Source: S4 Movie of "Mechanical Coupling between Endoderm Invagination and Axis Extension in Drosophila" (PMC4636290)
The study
The authors ask whether physical forces from neighbouring tissues contribute to germband extension, the lengthening of the embryo's main body axis. They track cell shapes in wild-type and mutant embryos, and film whole embryos to time the tissue movements of gastrulation relative to the start of germband extension.

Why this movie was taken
It is an example from the whole-embryo timing work, showing the ventral side, where the prospective mesoderm lies. A living wild-type embryo carries the whole-membrane markers Resille-GFP and Spider-GFP, so cell outlines appear bright in greyscale. It was mounted in agarose at late stage five and imaged by light sheet microscopy (mSPIM) from four perpendicular views, which were fused; a single ventral slice is shown. Anterior is left. Stacks were taken every 30 s at 28–30°C. The movie runs from 10 min before to 10 min after the start of germband extension (time zero). There is no printed clock or scale bar.

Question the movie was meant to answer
What do cells on the ventral surface do around the start of germband extension, when, and where along the anterior–posterior axis?

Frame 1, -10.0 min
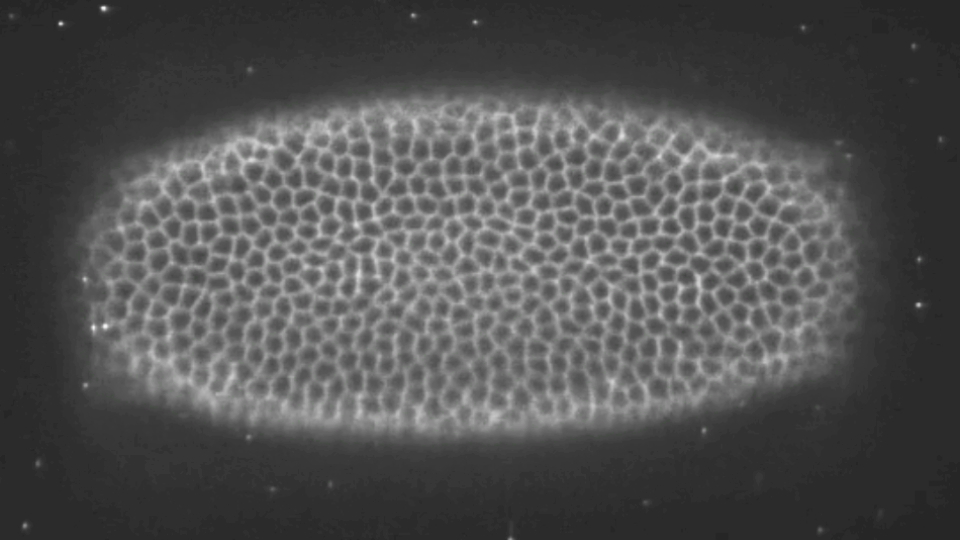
The ventral side of this Drosophila embryo is a single-layered epithelium at the end of cellularisation: membrane has grown down between the cortical nuclei of the syncytium, and Resille-GFP and Spider-GFP mark the resulting outlines. The prospective mesoderm lies along the ventral midline, flanked by the ectoderm that will form the germband. It is usually taken as about 18 cells wide, nine on each side (PMC8896829), and the surface in view is only about 16 cells across at mid-trunk, so nearly every cell here is probably mesoderm, with ectoderm at most along the margins. From other work, Dorsal turns on Twist and Snail in this tissue; downstream, Fog signalling and the adaptor T48 recruit RhoGEF2 and Rho1, and myosin II pulses shrink the apical surfaces. Because adherens junctions couple the cells, constriction can fold the band inward and pull on neighbouring ectoderm. The movie can place such movements in time and along the body axis relative to the start of germband extension, testing whether mesoderm invagination could supply an outside force.

Ten minutes before that start, the sheet is continuous and unfolded, with closely packed, polygonal cells from pole to pole. It is not perfectly uniform: near the midline in the central trunk, cells are slightly smaller (by about 6%) and less regular than those to the sides, with a few neighbours unequal in size. This may be the first uncoordinated apical constriction, but one frame cannot separate that from normal packing variation or from the slice cutting cells at different depths.

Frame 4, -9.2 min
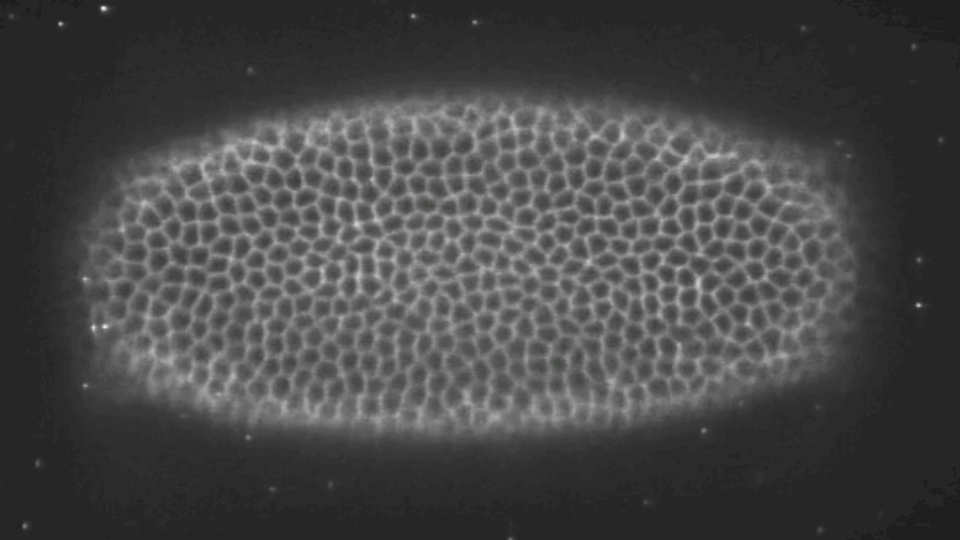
The ventral epithelium is still essentially holding its shape: over this single stack interval the same cells can be matched one to one across the trunk, with the same neighbours, and none has clearly shrunk, divided or left the surface. The slightly smaller, uneven cells near the midline are still there, so they reflect real cell geometry rather than frame-to-frame noise. They have not become progressively smaller, though, and no furrow has formed, so their unevenness is still not evidence of constriction.

Cells further to each side, probably also mostly mesoderm, remain compact and are not drawn out toward the midline. Underneath, Fog and Rho1 signalling may already be assembling apical myosin, which these membrane markers cannot report. In other studies early myosin pulses cause small, partly reversible area changes, which could easily be missed here. This interval serves as a baseline before any coordinated folding.

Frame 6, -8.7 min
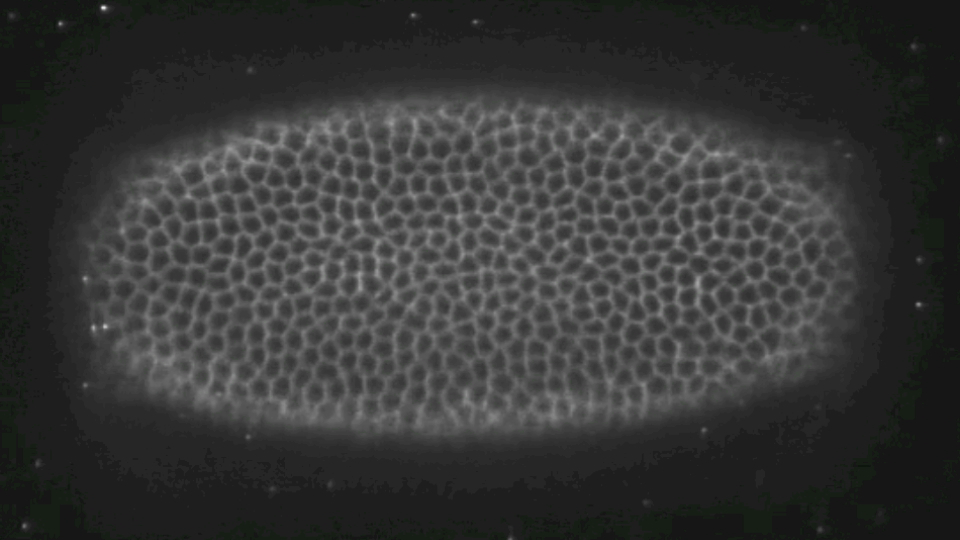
The ventral epithelium stays in its pre-furrow state for another 30 s. Cells across the central trunk can be matched one to one with the same neighbours, and their junctions have barely moved. The small, uneven midline cells, some short along the dorsoventral axis, keep nearly the same outlines, so no run of shrinking apices has begun. The whole field, background included, is dimmer, which reflects illumination or display scaling rather than loss of Resille-GFP or Spider-GFP from membranes.

Cells to either side are not stretched toward the midline, so any tension along it is still too weak or too unsynchronised to deform its neighbours visibly. Apical myosin is probably beginning to assemble there, as other studies would suggest at this stage, but membrane markers cannot show it. At this point, neither ventral folding nor any change in the sheet's axial length is detectable.

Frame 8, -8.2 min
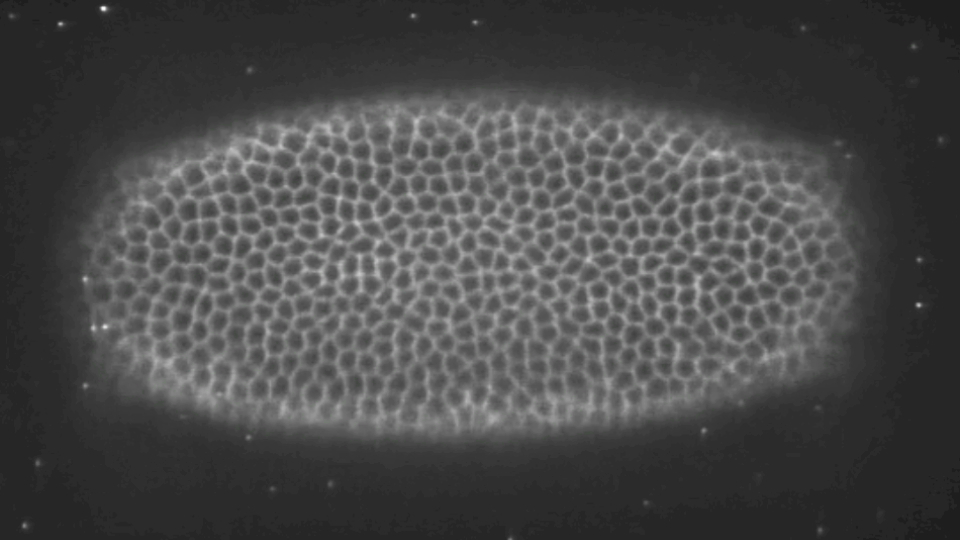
The prospective mesoderm still has not begun sustained apical constriction. Over these 30 s, trunk cells keep the same neighbours and nearly the same outlines, including the small, uneven cells near the midline, and the cells to either side are not drawn toward them. Membranes and background brighten together, reversing the earlier dimming, so this says nothing about Resille-GFP or Spider-GFP levels.

The lack of net change is becoming more informative. In other studies, mesodermal apices contract in pulses roughly a minute or so apart, and the cells then hold much of each reduction, so area loss accumulates. The minute and a half or so filmed up to now could span about one such cycle, yet midline apices have kept their average area to within a few percent. Actomyosin is therefore probably still too weak, or not yet well enough coupled to the junctions, to ratchet them inward, although small pulses could go undetected at this resolution.

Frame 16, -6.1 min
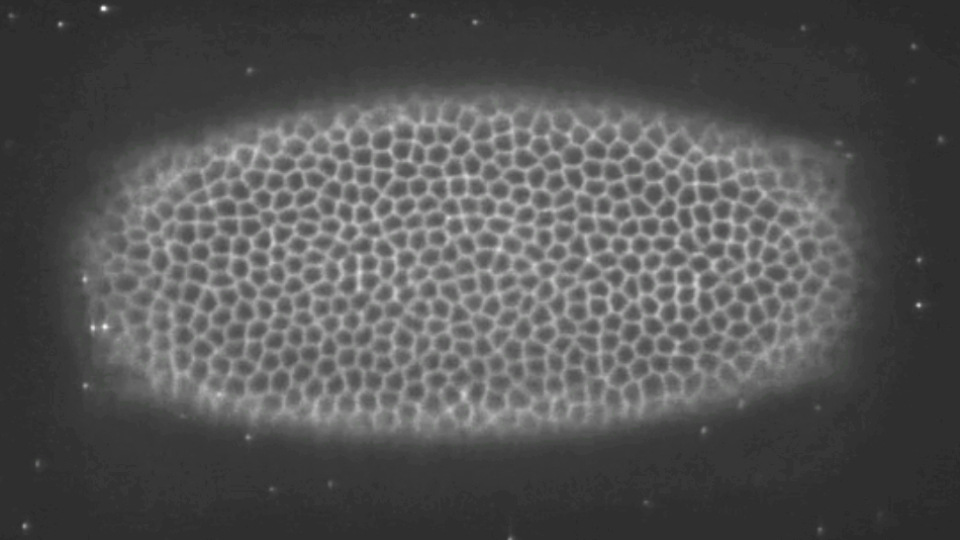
The prospective mesoderm begins to draw its two sides together very weakly, and only toward the anterior. Cells on opposite sides of the midline in the anterior trunk start to approach each other, at about 5% of their separation per minute by the last stack, whereas the mid-trunk shows no clear approach and the posterior trunk barely any. Trunk cells otherwise keep their places and neighbours over these two minutes, midline apices have lost at most about 5% of their area, and the cells beside them are not visibly elongated. If apical constriction has started, it is anterior and slight.

Outlines at the anterior end blur gradually while central ones stay equally sharp, which fits the anterior surface starting to tilt or sink relative to the slice. Several mid-trunk midline cells now look more regular, which weakens the suggestion that their initial unevenness was early constriction.

A few transverse junctions near the midline of the anterior trunk stay bright, but membrane markers cannot tell higher tension from overlapping membrane. The interval should cover one or more of the myosin pulses described in other studies, so most pulses here are probably not yet ratcheted into lasting area loss.

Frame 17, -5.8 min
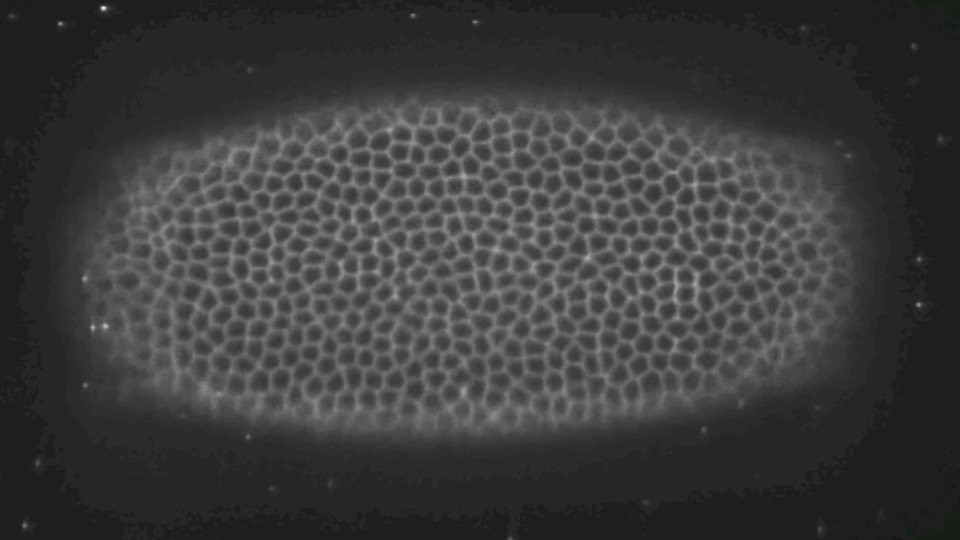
The prospective mesoderm probably begins to constrict along its whole length, still very gently. In this single stack interval cells on opposite sides of the midline approach each other everywhere along the trunk, fastest anteriorly (about 6% of their separation per minute) and about half as fast further back. Midline apices shrink by about 3 to 7% on average while those further to the sides keep their area, so the narrowing is concentrated at the midline. Cells match one to one with the same neighbours, and none is visibly drawn out yet.

A change this small in one step could still be a partly reversible pulse, but opposite motion on the two sides cannot come from drift of the embryo. Membranes and background dim together, so marker levels have not visibly changed.

The bright transverse junctions near the midline of the anterior trunk look fainter relative to their neighbours, while a similar pair further posterior stands out. Small changes in membrane tilt or overlap could do this, and these markers cannot show whether myosin or tension differs there. Movement along the axis is still not measurable, so any pull is mainly transverse.

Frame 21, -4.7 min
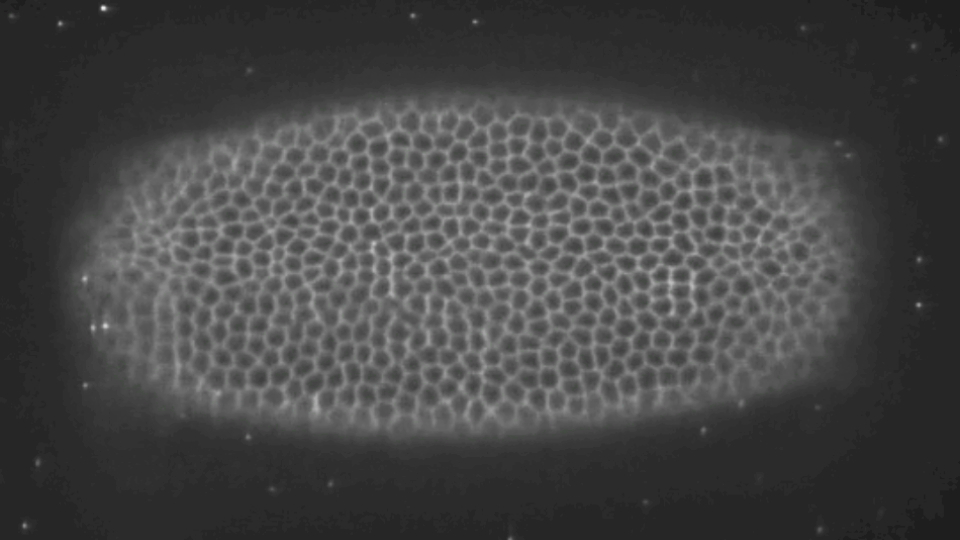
The prospective mesoderm is now constricting in a coordinated way, although nothing has folded. Over these two stacks a strip about six cells wide narrows by about 7% along the whole trunk, both sides moving toward the midline. Midline apices have lost roughly 15% of their area anteriorly and about 7% further back, while cells further out keep theirs. Crowding is clearest toward the anterior end, where outlines near the midline are tighter and a column of cells on one flank looks narrow along the axis.

The sheet also starts to shorten along its axis: cells near the anterior pole move toward the trunk by about a third of a cell diameter, posterior cells move anteriorly by about a quarter, and somewhere between them the tissue stays still. Shortening of about 2% per minute in the last stack is what a contractile strip anchored at the two ends would give. In other work the polar caps are pulled inward as the ventral sheet contracts (PMC9187723), so weak axial tension is likelier here than an unrelated head movement or change in curvature.

The bright transverse junctions in the anterior trunk stand out clearly. They may mark a persistent cell alignment, but membrane markers cannot show whether myosin or tension is higher there.

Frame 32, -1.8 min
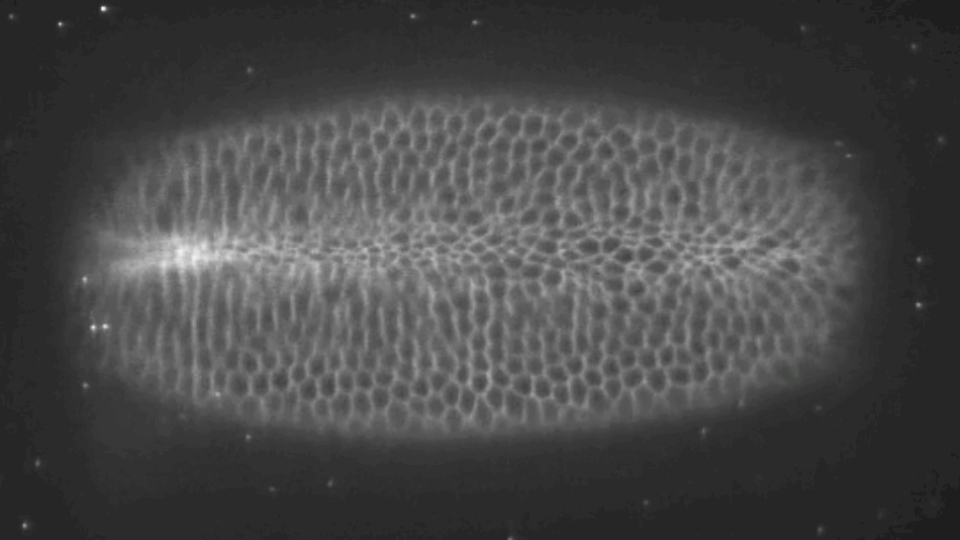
The prospective mesoderm now undergoes strong apical constriction and pulls tissue in from all sides, along the axis as well as across it. Midline cells shrink first toward the anterior end, where the average apex has lost about a third of its area by -3.2 min, then near the posterior end, and by -2.4 min a strip of shrunken apices runs through the trunk. By -1.8 min the average midline apex in the mid and posterior trunk has lost about 40%, though several in the mid-to-posterior trunk remain large. Many midline cells are narrow across the midline but still long along the axis, as expected when actomyosin tension meets more resistance lengthwise.

That resistance is not complete. Posterior cells move anteriorly by about one cell width and cells near the anterior end move posteriorly by up to about one, so the trunk shortens by about 7%, fastest near -3.2 min. The future germband is therefore being compressed along its axis before it extends.

Cells on both sides are drawn out toward the midline, most strongly anteriorly, while those farther out stay polygonal. Junctions are evidently transmitting the pull. Judging by cell counts, most stretched cells are probably marginal mesoderm, the population known to elongate toward the constricting cells in other embryos (PMC4846315). Dense anterior membrane signal suggests packed apices beginning to fold inward, though one slice cannot establish furrow depth.

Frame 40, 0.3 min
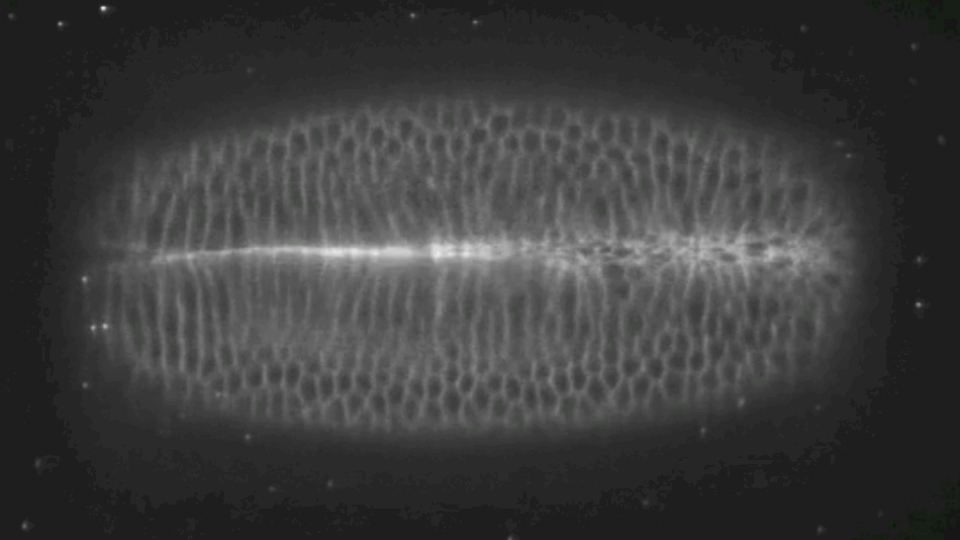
The prospective mesoderm is now closing into a ventral furrow, and closure spreads from the anterior. At -1.8 min only a dense anterior patch marked the fold; by -0.8 min its lips form a narrow seam over the front third of the embryo, and by 0.3 min this reaches mid-trunk, roughly a fifth to a quarter of the embryo's length further back. The shrunken apices that lined this path leave the surface in order, so they are probably internalised, although one slice shows neither depth nor cell shortening. Posterior midline cells keep constricting but remain exposed, some with sizeable apices.

Cells beside the furrow are drawn out toward it, and stretching now extends through mid-trunk and posteriorly. Most are probably still marginal mesoderm, or the mesectoderm just outside it; the outermost cells stay polygonal. Transverse pull is therefore strong at the onset of germband extension, while posterior invagination is incomplete.

Axial movement reverses in this interval. Posterior cells keep moving anteriorly, ever more slowly, until about -0.8 min; then shortening stops, and in the last stack mid-trunk and posterior cells move backwards by a tenth to a fifth of a cell width. The onset of extension thus coincides with the front half of the mesoderm leaving the surface. Release of the axial compression, pull from the posterior and intercalation could each contribute, and this view cannot separate them.

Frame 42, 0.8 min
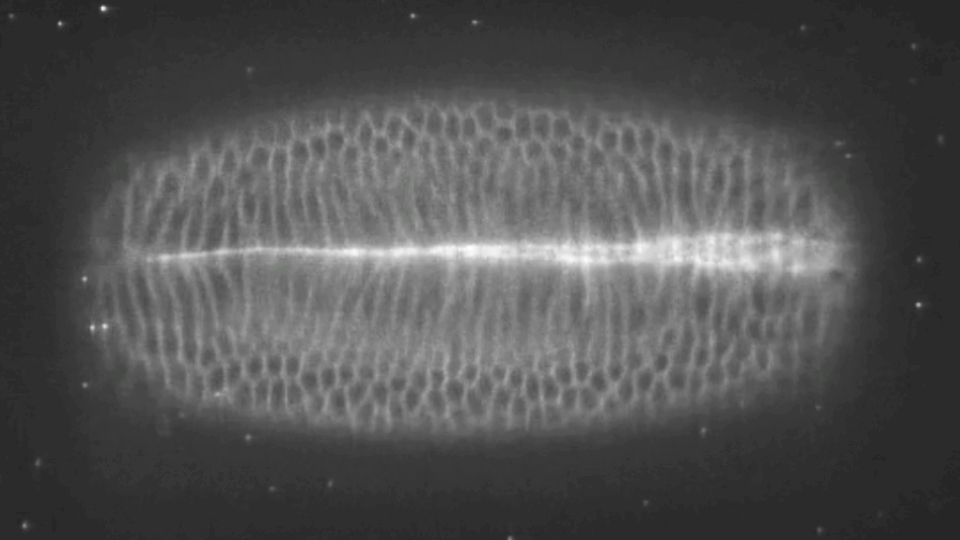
The posterior prospective mesoderm rapidly catches up in constriction. In one stack interval the sizeable apices still exposed along the posterior midline disappear into a continuous, dense membrane band. This band is a narrow seam through mid-trunk but broad toward the posterior pole, so the fold's lips there have probably not met and the packed apices are probably still at or near the surface. General brightening exaggerates the band, but cannot explain the loss of cell outlines.

Posterior apices vanish nearly together, unlike the ordered closure of the anterior half. Cells there were already constricted, and probably crossed from flattening to inward buckling as a group; in other studies the mesoderm behaves as a bistable sheet that passes a transitional shape and then folds quickly (PMC8896829), but this slice cannot show it.

Flanking cells remain strongly drawn out toward the midline along the trunk, while the outermost stay polygonal. Axial lengthening is now clear as well: mid-trunk and posterior cells on both flanks move backwards by a fifth to a third of a cell width, while the anterior end moves slightly forwards, so the trunk stretches by about 2.4% per minute. Transverse pull and axial lengthening therefore coexist just after onset.

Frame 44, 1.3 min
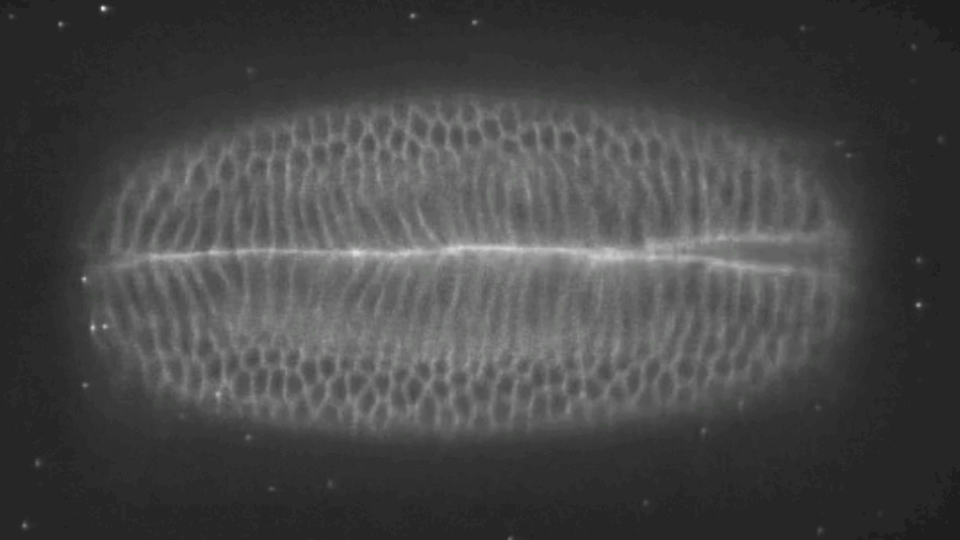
The posterior prospective mesoderm now buckles inward. In this one stack interval, its broad, dense band of constricted apices gives way to a groove that widens toward the posterior pole, with two lips around a nearly featureless gap. The apices have probably sunk below the imaged slice. Further forward, the lips now meet in a thin seam through mid-trunk, so closure lags posteriorly.

As the groove deepens, it pulls more strongly on its posterior neighbours: cells that were fairly compact beside the band are now long and narrow across the embryo, while the outermost cells remain polygonal.

The surface also lengthens fast along the axis, by about 5 to 6% per minute. Flanking cells in the mid and posterior trunk move backwards by about a third of a cell width, and tissue at the anterior end moves forwards by up to about as much. The stretched cells record this divergence: in mid-trunk their midline ends lie more posterior than their outer ends, whereas near the anterior end their midline ends lie more anterior, on both sides of the seam. Tissue nearest the midline thus probably moves furthest, as expected if axial compression imposed by the contracting mesoderm is released as it sinks. Early germband extension could produce the same backward flow.

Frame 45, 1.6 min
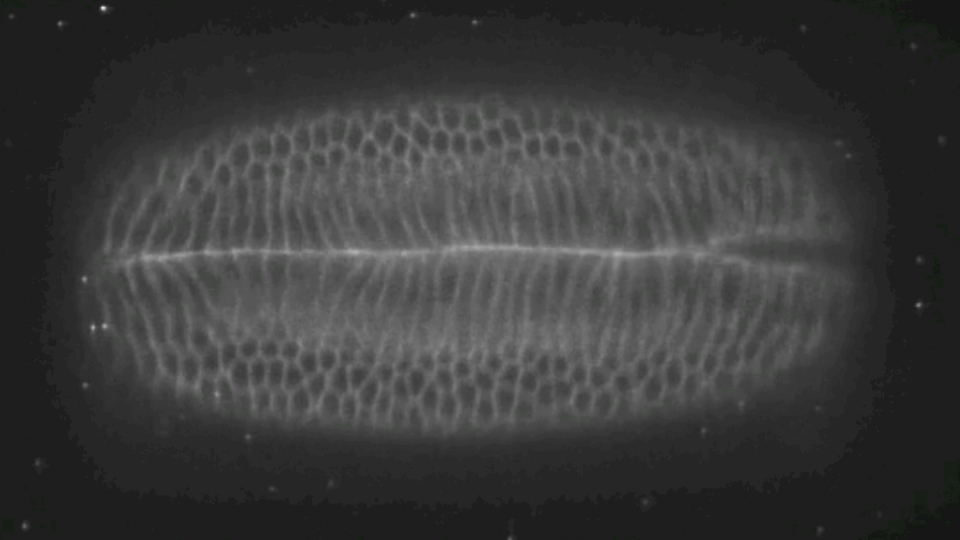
The ventral furrow is now closing in the posterior trunk, with the tissue on its two sides brought together over the internalising mesoderm. In one stack interval the point where the lips meet moves posteriorly by nearly a tenth of the embryo's length, several times further than the surface beside it flows, so this is real zippering. A short groove remains open near the posterior pole, its floor probably below the imaged slice. Posterior closure is thus catching up within about a minute of the groove opening.

The flanking cells remain long and narrow across the embryo, and polygonal cells on both sides move about two-fifths of a cell diameter closer to the midline, so lateral tissue is still being drawn in. Membranes in the stretched zone are easier to trace, probably because the surface is settling back into the slice.

Axial lengthening continues at about 6% per minute: posterior cells on both flanks move backwards by a third to half a cell width, the mid-trunk by up to a fifth, and the anterior end forwards by about a quarter. Cells slant with their midline ends posterior in parts of the posterior trunk too, including beside newly closed furrow, which fits faster posterior flow at the midline than at the flanks. No cell rearrangement is demonstrated.

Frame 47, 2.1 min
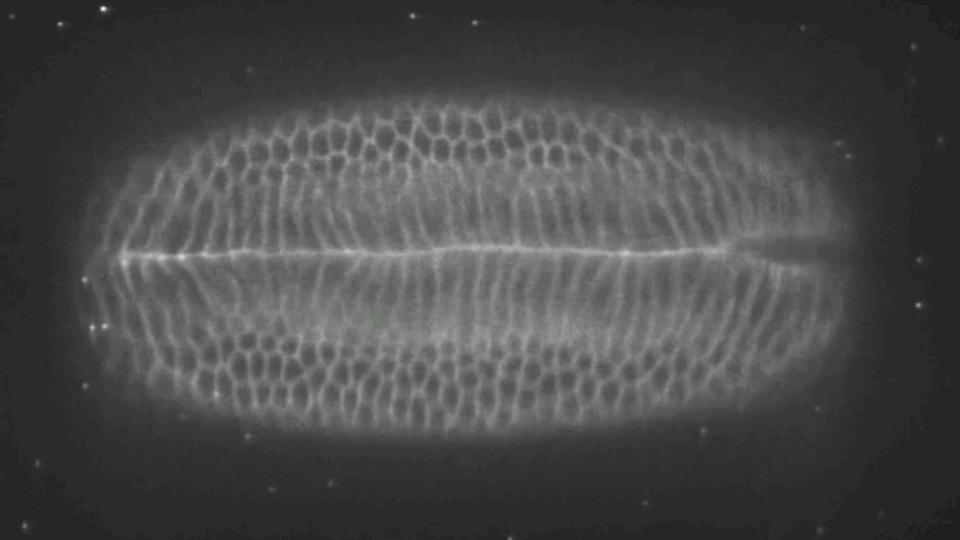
The germband is lengthening fast while the ectoderm keeps moving in to replace the internalised mesoderm. On both sides, polygonal cells move about half a cell diameter toward the midline without becoming stretched themselves, as lateral ectoderm does in other embryos, where it shifts ventrally as a coherent cohort (PMC4846315). Further rows come into view at the flanks. The long transverse cells persist beside the seam, so tissue is still being drawn ventrally after closure.

Posterior ectoderm on both flanks moves backwards by about half a cell width, mid-trunk cells by a fifth at most, and anterior cells slightly forwards, while particles outside the embryo stay put. The trunk therefore stretches by about 5 to 6% per minute. Many ectodermal cells have now regained about the axial position they held before the mesoderm contracted. Much of the lengthening so far could thus be recovery from that compression, with posterior pull and intercalation adding an unknown share. Matched cells keep their neighbours.

The posterior groove remains open. Its closure point advances only about as far as the nearby seam flows backwards, so it is carried mostly by the tissue and zippering proper has slowed.

